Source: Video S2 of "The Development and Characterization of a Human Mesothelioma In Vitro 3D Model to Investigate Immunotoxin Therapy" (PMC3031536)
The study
The authors grow human mesothelioma cells as 3D spheroids and as flat monolayers, and test SS1P on them. SS1P is an immunotoxin: the Fv part of an antibody against mesothelin, a surface protein of these tumour cells, fused to a fragment of Pseudomonas exotoxin A.

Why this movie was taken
To follow the immunotoxin in a living spheroid over time. According to the text, the spheroid is made of NCI-H226 cells (10,000 cells seeded per spheroid; typically about 700 µm across and 150 µm thick). SS1P labelled with Alexa Fluor 488 (green) was incubated with the spheroid at 10 µg/mL. Single panel: green fluorescence overlaid on the transmitted-light image (grey), a confocal optical section 15 µm thick, close to the middle of the spheroid. The methods give one image every 15 min for 16 h (64 frames here). No clock or scale bar is seen in the first and last frames. Video S1 is the green fluorescence version.

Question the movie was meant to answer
Where in the spheroid section is the labelled immunotoxin found, and how does its distribution and intensity change over time?

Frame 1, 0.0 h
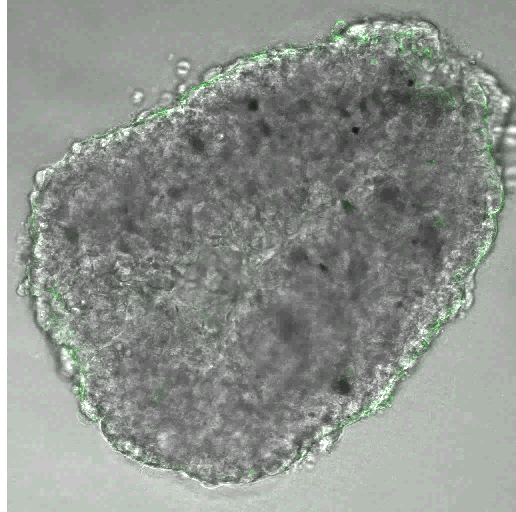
This spheroid is a compact mass of NCI-H226 mesothelioma cells that have packed together without vessels, so SS1P must enter from the surrounding medium and diffuse through the narrow spaces between cells. Mesothelin is anchored on the tumour cell surface. From other work, SS1P that binds it is endocytosed and processed, and its toxin fragment reaches the cytosol, where it inactivates elongation factor 2, stops protein synthesis and can kill the cell. Tight cell contacts, and capture by the first mesothelin-bearing cells it meets, could both hold the drug near the surface; the experiment asks how far it gets.

At this first time point SS1P has already reached the outermost cells, since its signal forms a thin, broken line around most of the margin. The patchiness may reflect uneven mesothelin or uneven access. Signal also extends among the looser cells of a bulge at one end, where wider gaps probably let the drug in. The interior carries only faint, scattered patches, which could be early entry along clefts or autofluorescence from dying cells. The spheroid is still cohesive, with a few rounded cells lying loose outside it, so no toxin effect can be read yet. The label reports where the protein is, not whether it has killed.

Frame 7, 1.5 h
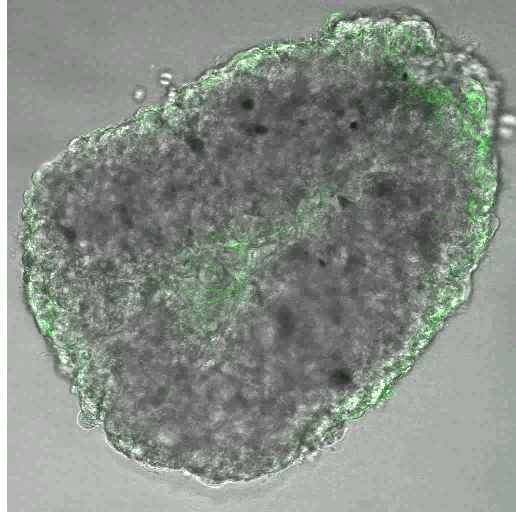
SS1P is loading the outer cells and moving inward between them: the thin line at the margin has become a band roughly one to a few cells deep. Within the band the drug outlines individual cells as rings, most clearly beside the bulge, as expected if it is bound to surface mesothelin or held in the gaps between cells. Most of this deepening comes in the first hour, then slows, probably because the outer cells capture drug before it can pass.

A second pool grows in the centre, from a barely visible network at the start to a bright mesh around cells. A thinner arm runs from it toward the bulge, brightest at the pool and fading before it reaches the flank, while tissue on either side stays nearly dark. A front diffusing in from the rim within this plane should be brightest at its rim end. The drug therefore probably came from the top or bottom of this flattened spheroid, perhaps along a cleft, although dense tissue may hide some signal. The mesh's growth argues against autofluorescence there. The spheroid remains cohesive.

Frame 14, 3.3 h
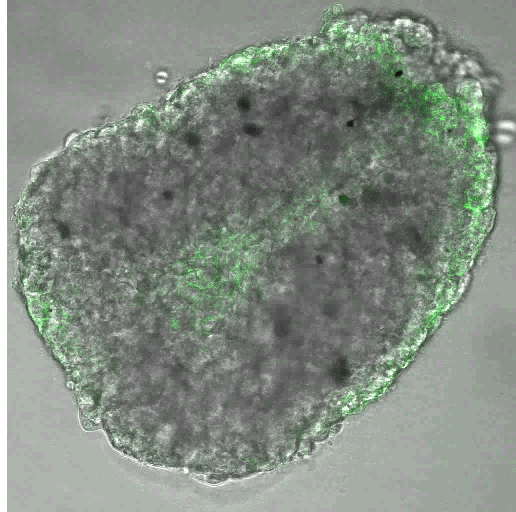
SS1P is now penetrating fastest beside the bulge, where the labelled cells have grown from a small cluster into a brighter patch several cells deep. Elsewhere the rim thickens only slightly, and the lower margin stays weak, so entry is uneven. Looser packing beside the bulge probably gives the drug wider paths, though higher mesothelin there would also retain more of it.

The central pool broadens and its mesh fills in between the first bright outlines, nearing a plateau by about 3 h. The arm toward the bulge now meets label advancing from the flank, so the two pools join after growing separately. Their junction therefore does not show how the drug first reached the centre. Most tissue on either side remains nearly dark.

The bulge cells, outlined by drug until about 2.5 h, lose signal as their transmitted-light image begins to blur, so they are probably drifting out of the section. At the bulge's edge a drug-ringed cell rises off the margin as a sphere, either loosening its contacts or being extruded. The rest of the spheroid is cohesive, with no clear toxin damage.

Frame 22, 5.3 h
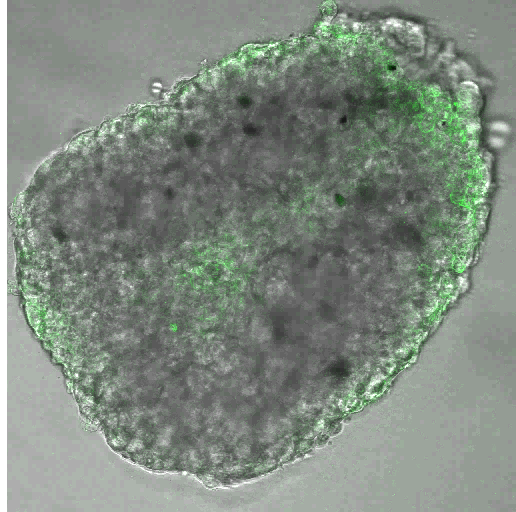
SS1P keeps advancing from the side beside the bulge, while the central pool has peaked and begins to lose signal. The labelled patch on the flank extends deeper through a speckled zone with no sharp front, as expected when drug leaks past cells that have already bound some of it. From about 4.1 h, SS1P clearly outlines a group of cells on the inner side of the nearby rim, and rings appear further inward by 5.3 h. Drug is therefore still reaching new surfaces or gaps between cells. The rim elsewhere holds its signal but deepens little.

The central mesh dims slightly after about 4 h, and the arm fades at its pool end while brightening at its flank end. Local supply to the centre may have slowed, or bound drug may be internalised and degraded, though a changing section could contribute. One compact bright spot beside the pool brightens until about 4.6 h and persists, possibly a dying cell or debris trapping label.

The cell that rose from the bulge's edge now sits clear of the margin as a labelled sphere. With one such cell and no untreated spheroid beside it, this cannot be called toxin damage; the mass itself stays cohesive.

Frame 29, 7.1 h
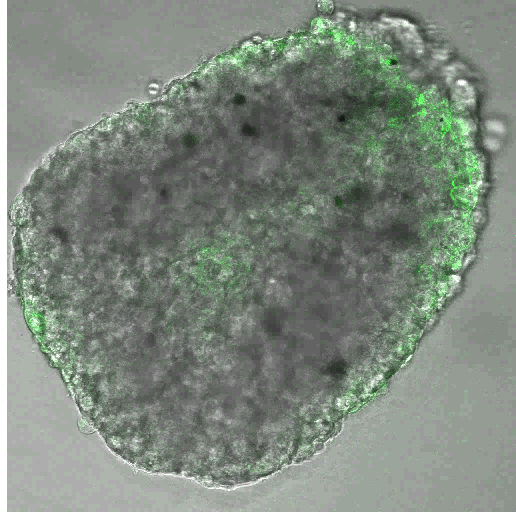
SS1P's distribution is shifting toward the bulge-side flank, while the central pool loses signal. Its mesh dims and shrinks by about a quarter in area, and the middle of the arm dims too, although the arm remains continuous and its flank end still brightens. The flank gains signal at the same time, so overall dimming does not explain the loss. With less fresh drug reaching them, central cells may be internalising and degrading what they hold; local bleaching without replacement or a shifted section could also contribute.

Along the flank, SS1P sharply outlines a few polygonal cells between about 5.6 and 6.1 h, which suggests much of it is still at cell surfaces or in the gaps between cells. These outlines change shape afterwards, as cells move or the section shifts. Labelled patches also appear on the inner side, showing slow, uneven advance. The rim on the opposite side weakens, except for one small bright group, where drug rings one cell strongly.

The compact spot beside the pool fades between about 5.6 and 6.6 h, so it was not a lasting trap. The spheroid mass remains cohesive, without clear toxin damage.

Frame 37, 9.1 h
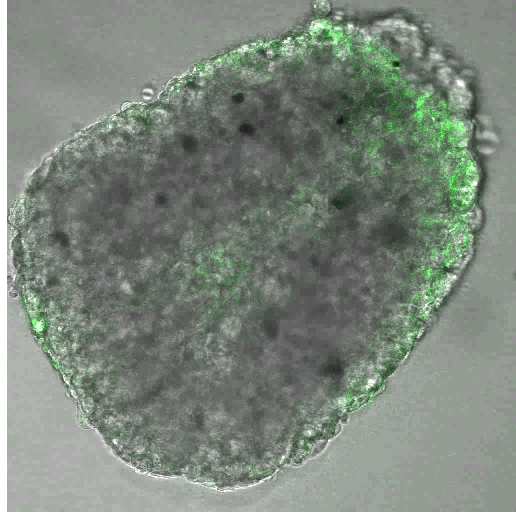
SS1P has largely stopped gaining ground and is instead being redistributed within the cells that already carry it. On the bulge-side flank, the sharply outlined cells keep clear borders until about 7.9 h. From about 8.1 h many of these borders break up into a grainier signal spread across a rounded group of cells. On the opposite rim, one cell ringed by drug at 7.1 h becomes filled with signal by 9.1 h. Bound drug moving from the surface into endosomes would look like this, but tilted membranes, a shifted section or label leaking into a damaged cell could too. Labelled tissue inward of the flank fills in only slightly, mainly as a short streak just inside the lower flank, probably because nearer cells still capture much of the drug.

The central pool keeps falling at about the same pace as before, by roughly a fifth in these two hours, while the arm beside it holds its level. Replacement in the centre is therefore still slower than loss.

The flank's cell group now protrudes as a lobe above a deeper notch in the margin. This could reflect local contraction or weakening contacts, but without detachment or spreading breakdown it is not evidence of killing.

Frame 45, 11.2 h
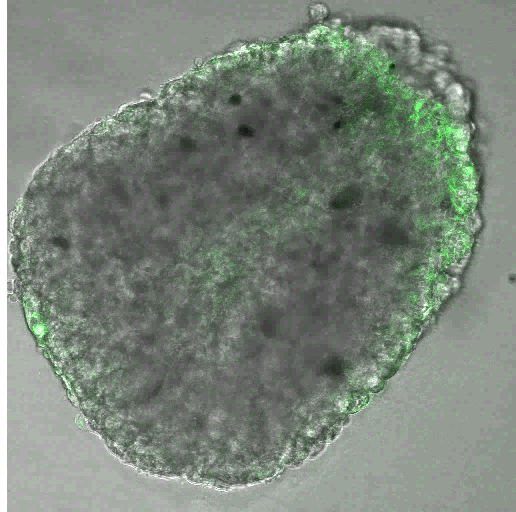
SS1P is now nearly in balance on the bulge-side flank: the outer cells keep their signal, and the tissue behind them neither fills further nor empties. Cells at that margin stay bright, with short curved outlines appearing and breaking up among grainy signal, and no new front moves inward. The outer cells probably keep binding drug from the medium as fast as they process it, while little leaks past them.

Net loss is concentrated in the central pool, which dims by about another fifth while the arm changes little. The medium's signal does not fall, so drug outside does not seem to be running out. Since the flank holds steady, uniform bleaching does not explain the central decline either; local internalisation and breakdown with poor resupply fits better, though the section may also be shifting. The small bright group on the opposite rim persists, showing local retention or continued uptake. The streak just inside the lower flank shortens into a rounded patch.

The flank's lobe becomes narrower and blends into its neighbours, so its earlier protrusion was not the start of detachment. The spheroid mass remains cohesive, without clear toxin damage.

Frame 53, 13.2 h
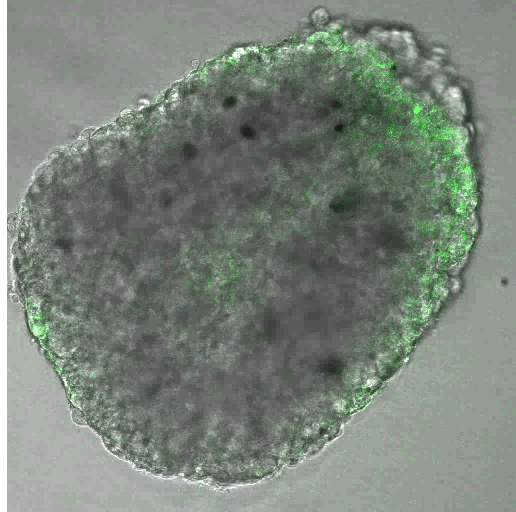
SS1P is thinning slightly in the brightest outer cells of the bulge-side flank while the tissue behind them still gains a little. The outer cells remain the main labelled population, but many of their curved outlines break into shorter pieces and grains, and their signal falls by roughly a tenth or less by 13.2 h. A zone several cells in brightens weakly without a sharp front, as expected if a little drug leaks past the outer layer; a shift in the section could look similar. The signal from the medium does not fall, so scarce drug is an unlikely cause of the outer dimming. Faster breakdown, less free surface mesothelin or bleaching are more plausible. If the toxin is blocking protein synthesis, cells might fail to replace mesothelin, but this movie cannot test that.

The central pool stops declining and stays faint, and the arm fades only at its pool end, so what remains is retained or slowly replaced. The small group on the opposite rim weakens slightly. The bulge cells show almost no label, but their transmitted-light image is now strongly blurred, so they mostly lie outside the section and cannot be read as cells lacking mesothelin. The spheroid mass stays cohesive.

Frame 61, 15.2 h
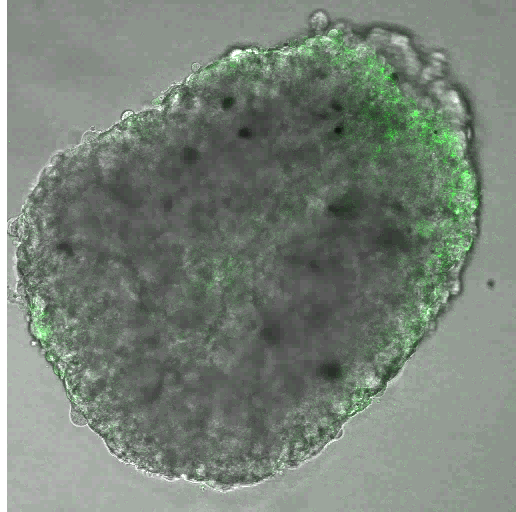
SS1P is close to a steady distribution: the outer cells of the bulge-side flank remain its main holders, and no new front moves inward. Their signal is mostly grains and short fragments, although a few cells low on the flank still show whole outlines, so some drug is probably still at surfaces. The brightest cluster beside the notch shrinks by 15.2 h, as expected if bound drug is being internalised and broken down while limited new binding continues. Just inside the flank, the rounded patch already present brightens to a filled disc about the size of one cell near 14 h and then weakens. It could be drug collected inside a cell, a leaky dying cell, or labelled membrane lying flat in the section.

The central mesh stays faint, dimming only slightly. The opposite-rim group becomes grainier without much loss.

The spheroid's outline is about 5% smaller in area than at the start, through compaction or a shifting section. A small sphere grows on the margin opposite the lower flank, and a smooth bulge on the lower margin persists, though that bulge has come and gone since the beginning. Early blebbing from toxin stress or ordinary loosening could both look like this, so killing is not shown.

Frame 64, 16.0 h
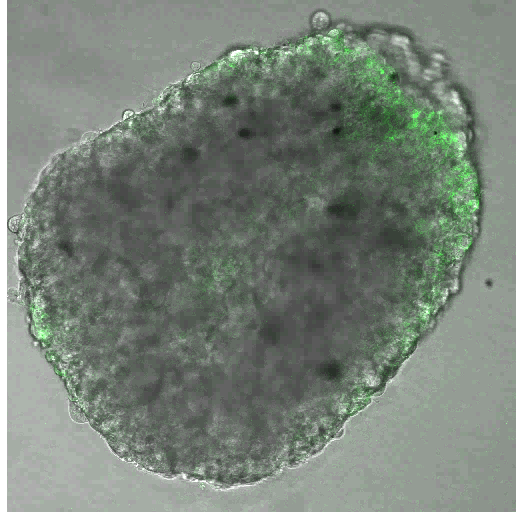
SS1P's distribution barely changes in this last interval, so binding and loss are close to balance. The outer cells of the bulge-side flank still hold most of the drug, as grains and short fragments with a few cells still outlined. The filled patch just inside them fades further, and the central mesh stays faint. The small opposite-rim group remains labelled, and no new front enters the dark tissue between.

A few marginal cells look rounder, including one at the flank's edge and others on the outer surface. Toxin stress or loosening contacts could cause this, but a small focus shift would also sharpen their outlines. The spheroid mass stays cohesive, so killing is not shown.

Over 16 h, then, SS1P loaded the rim early, advanced substantially only from one flank, and filled a central pool that later lost about half its signal. The section's total signal rose for about 5 h and then stayed nearly level, so drug shifted from centre to flank more than it disappeared. Uneven access, capture by outer cells and internalisation probably combined to produce this pattern; bleaching may add to local losses but cannot explain a decline confined mainly to the centre.

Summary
SS1P enters this vessel-free mass of NCI-H226 cells from the medium, moving through gaps between cells and probably binding surface mesothelin on the way. At 0.0 h it marked a thin, broken rim and some bulge cells. By 1.5 h the rim was one to a few cells deep, and a separate mesh had appeared in the centre with an arm reaching toward the bulge. The centre peaked at about 3–4 h, while drug advanced fastest beside the bulge. That flank kept filling until roughly 8 h and gained only a little deeper label later. The central pool fell steadily from about 5 h, had lost half its peak by 11 h, then levelled off. From 8 h, many sharp cell outlines on the flank gave way to grainy signal, consistent with endocytosis, although vesicles were not resolved and a few outlined cells remained to the end. The section's total signal rose for about 5 h and then stayed nearly level. The mass stayed cohesive, so this movie shows delivery, not killing.

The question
The movie answers this partly. Labelled SS1P lies mainly at the rim, in a broad flank beside the bulge and in a central pool, while much of the tissue between stays nearly dark. Comparing 0.0 h with 3.3 h shows early rim loading and central filling; 9.1 h shows the flank bright and the centre reduced; 13.2 and 16.0 h show a persistent flank with a weak centre. Penetration is therefore limited and uneven. A HER2-directed immunotoxin also reached mainly the outer layers of breast cancer spheroids (PMC5406658), and modelling of SS1P attributes poor penetration partly to capture by antigen on the first cells met (PMC4208831). The medium's signal did not fall, so drug outside was probably not exhausted. Absolute intensity is less certain: scattering by dense tissue, bleaching and shifts in the section affect it, and fluorescence cannot distinguish bound, internalised or degraded drug, or show toxin activity.

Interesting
First, the central pool fills early, before label from the flank reaches its arm, then loses half its signal while the flank gains. The arm was at first brightest near the pool, so entry from above or below, perhaps along a cleft, is likely (moderate confidence). A model fitted to another mesothelin-bearing line gives uptake of bound SS1P at 0.22 per hour (PMC4208831), fast enough for internalisation to matter over these hours. Z-stacks with an inert dextran of similar size would map the paths.

Second, the bulge cells were outlined by drug until about 2.5 h, then lost signal as their image blurred. They most likely left the section rather than lacking mesothelin (moderate confidence). The same slow shift could affect other regions; z-stacks would correct for it.

Third, one drug-ringed cell rose off the bulge's edge from about 2.5 h and became a sphere clear of the margin by about 5 h, and other rounded cells appear later. A smooth bulge on the lower margin was there from the start. These could be early toxin injury or ordinary loosening (low confidence). Untreated and inactive-toxin controls, imaged with a caspase reporter, would test this.

